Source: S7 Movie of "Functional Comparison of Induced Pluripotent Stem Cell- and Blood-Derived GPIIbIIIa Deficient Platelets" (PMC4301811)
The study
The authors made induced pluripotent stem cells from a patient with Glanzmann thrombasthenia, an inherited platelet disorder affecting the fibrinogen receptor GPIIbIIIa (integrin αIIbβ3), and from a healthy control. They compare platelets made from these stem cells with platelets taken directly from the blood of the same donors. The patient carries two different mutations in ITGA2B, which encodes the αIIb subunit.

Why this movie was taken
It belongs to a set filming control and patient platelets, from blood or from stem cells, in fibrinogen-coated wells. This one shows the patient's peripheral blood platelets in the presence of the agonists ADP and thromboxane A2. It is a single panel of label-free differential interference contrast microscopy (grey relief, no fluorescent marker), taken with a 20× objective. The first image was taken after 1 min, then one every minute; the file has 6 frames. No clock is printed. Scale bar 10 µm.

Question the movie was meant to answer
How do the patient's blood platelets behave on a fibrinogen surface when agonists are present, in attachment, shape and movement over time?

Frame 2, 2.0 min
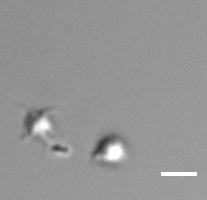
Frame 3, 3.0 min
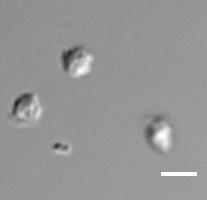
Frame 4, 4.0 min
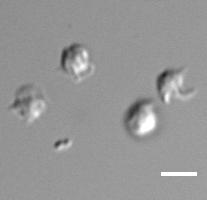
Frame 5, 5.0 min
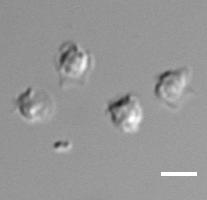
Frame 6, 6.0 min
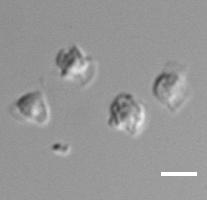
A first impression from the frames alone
The large cells are big for platelets, so the identity of the spreading cells is open. Seen: by the scale bar the unspread bodies are about 8-9 µm across, while the small body is about 5 µm long; only the large ones make folds and broad veils. Known: resting human platelets are usually about 2-3 µm across, and leukocytes can bind fibrinogen through αMβ2 without αIIb. Earlier notes report similar sizes in the control movie, which favours a shared cause such as scale calibration, activation swelling or the same cell type in both preparations. Inference: if the large cells are leukocytes, the small body might be the only platelet here and the reading of the movie would reverse.

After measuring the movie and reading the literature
Oversized platelets: scale bar suspected, not white cells
The patient's cells measure about 8-10 µm by the movie's scale bar, but healthy platelets filmed with the same bar look oversized too and the paper's bars disagree with each other, so a doubtful scale is a likelier reason than white blood cells, although no marker was imaged in this movie.

The first reader saw that the cells spreading in the patient movie look large for platelets and asked whether they might be white blood cells. What would decide this, a surface marker with a DNA stain in the same well, was not imaged, and the pixel size cannot be recalibrated. What follows is therefore indirect.

The measurement holds. By the 36-pixel bar, compact bodies are about 8-10 µm across (7 outlines); the two-lobed neighbour is under 6.2 µm long. Four of four large cells form folds or veils.

Size alone does not single out the patient cells. The healthy blood movie has the same bar, and its cells throw out filopodia and flatten quickly, as platelets do. Yet its three whole rounded bodies exceed 7 µm, and two of two measured spread cells, both cut by the frame, have chords of roughly 11.5-12.5 µm. A published DIC assay gives about 29.5 µm², about 6 µm across. Patient bodies are 0.95-1.25 times control bodies (similar to one of three, wider than two) and smaller than a spread control platelet. Leukocytes should be larger than a normal spread platelet, if the two movies share magnification.

The paper's bars also conflict. Figure 4A's bar equals about 88 pixels of the S1 frame, whose own bar is 61. Carried to the patient panel it equals about 71 against 36, which would make the cells about 4.5 µm. Figure 4C shows marker-defined patient platelets of about 4-5 µm.

Some measurements go the other way. Control platelets in Figure 4C are about 8-11 µm, leaving less than a twofold discrepancy with their movie, and Figure 2A's bar makes marker-positive blood platelets 11-13 µm. So the bars are inconsistent, but I cannot prove which is wrong. I hold a scale error in the blood movies at about 60%, and truly large or swollen platelets at about 28%.

Leukocytes remain possible at about 7%: the preparation was only spun, and fibrinogen adhesion could enrich them. Against this, three of three flow plots of patient blood give 99.4-99.8% CD42b-positive events, though a platelet gate could hide larger cells.

Nothing biologically new remains. The useful point is caution with µm values from these movies. A stage micrometer image, or CD42b, CD45 and DNA labelling of adherent cells, would settle it.

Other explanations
(a) Bar correct; platelets swollen, flattened, haloed or large (about 28%). For: agonists present; halo; Fig 2A sizes and the large Fig 4C control cells. Against: Fig 4C patient cells of 4-5 µm; same-image bar conflict.
(b) Large cells are leukocytes (about 7%). For: no marker in this movie; folds and veils fit phagocytes; only a two-step spin, no leukocyte depletion described; fibrinogen adhesion could enrich leukocytes where patient platelets adhere poorly (16.5% against 63%); S7 cells somewhat wider than 2 of 3 control bodies. Against: 99.4-99.8% of patient blood events CD42b-positive in 3 of 3 plots, though a platelet scatter gate could hide large cells and the assay is not of adherent cells; 4 of 4 cells would have to be contaminants. No nucleus can be made out, but DIC here cannot exclude one.
(c) Two-lobed body the only platelet (about 4%): unchanged in 6 of 6 frames; platelet, fragment or debris cannot be told apart.
Remaining few per cent: other cells or mixtures.

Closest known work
PMC4301811 (source, opened): nearest result; Fig 4C shows patient CD42b-positive, DAPI-negative cells on fibrinogen. Left as new: only the numerical disagreement between its scale bars, a reporting matter, not biology. PMC8931011 (passages opened): DIC platelet spreading, about 29.5 µm² mean; same method, no Glanzmann cells, substrate and agonist for that mean not checked. PMC12355061 (passages opened): spreading on fibrinogen lines; no size used. PMC7281675 (opened by term search, no match): not used as evidence. PMC8115186 and PMC10114603 (abstract openings only): leukocytes occur in platelet-rich plasma, making rival (b) a known possibility.

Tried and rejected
Segmentation with a fixed threshold tuned on the control fragmented S7 cells because its contrast is lower; replaced by contrast-scaled thresholds. By-eye spread spans of 13-14 µm corrected to at most about 12.5 µm by edge profile. My earlier claim of 0.9-1.4 times control bodies mixed two methods and is replaced by 0.95-1.25. Blur scale as a magnification check: S7 and S4 spectra fall with pixel frequency somewhat like S5 (40x), but resampling, focus and compression could do this; no weight given. Bars are 61, 61, 73, 52 px in four '40x' files and 36 px in both '20x' files, so crops appear resampled and camera pixel size cannot be recovered; no camera record found.

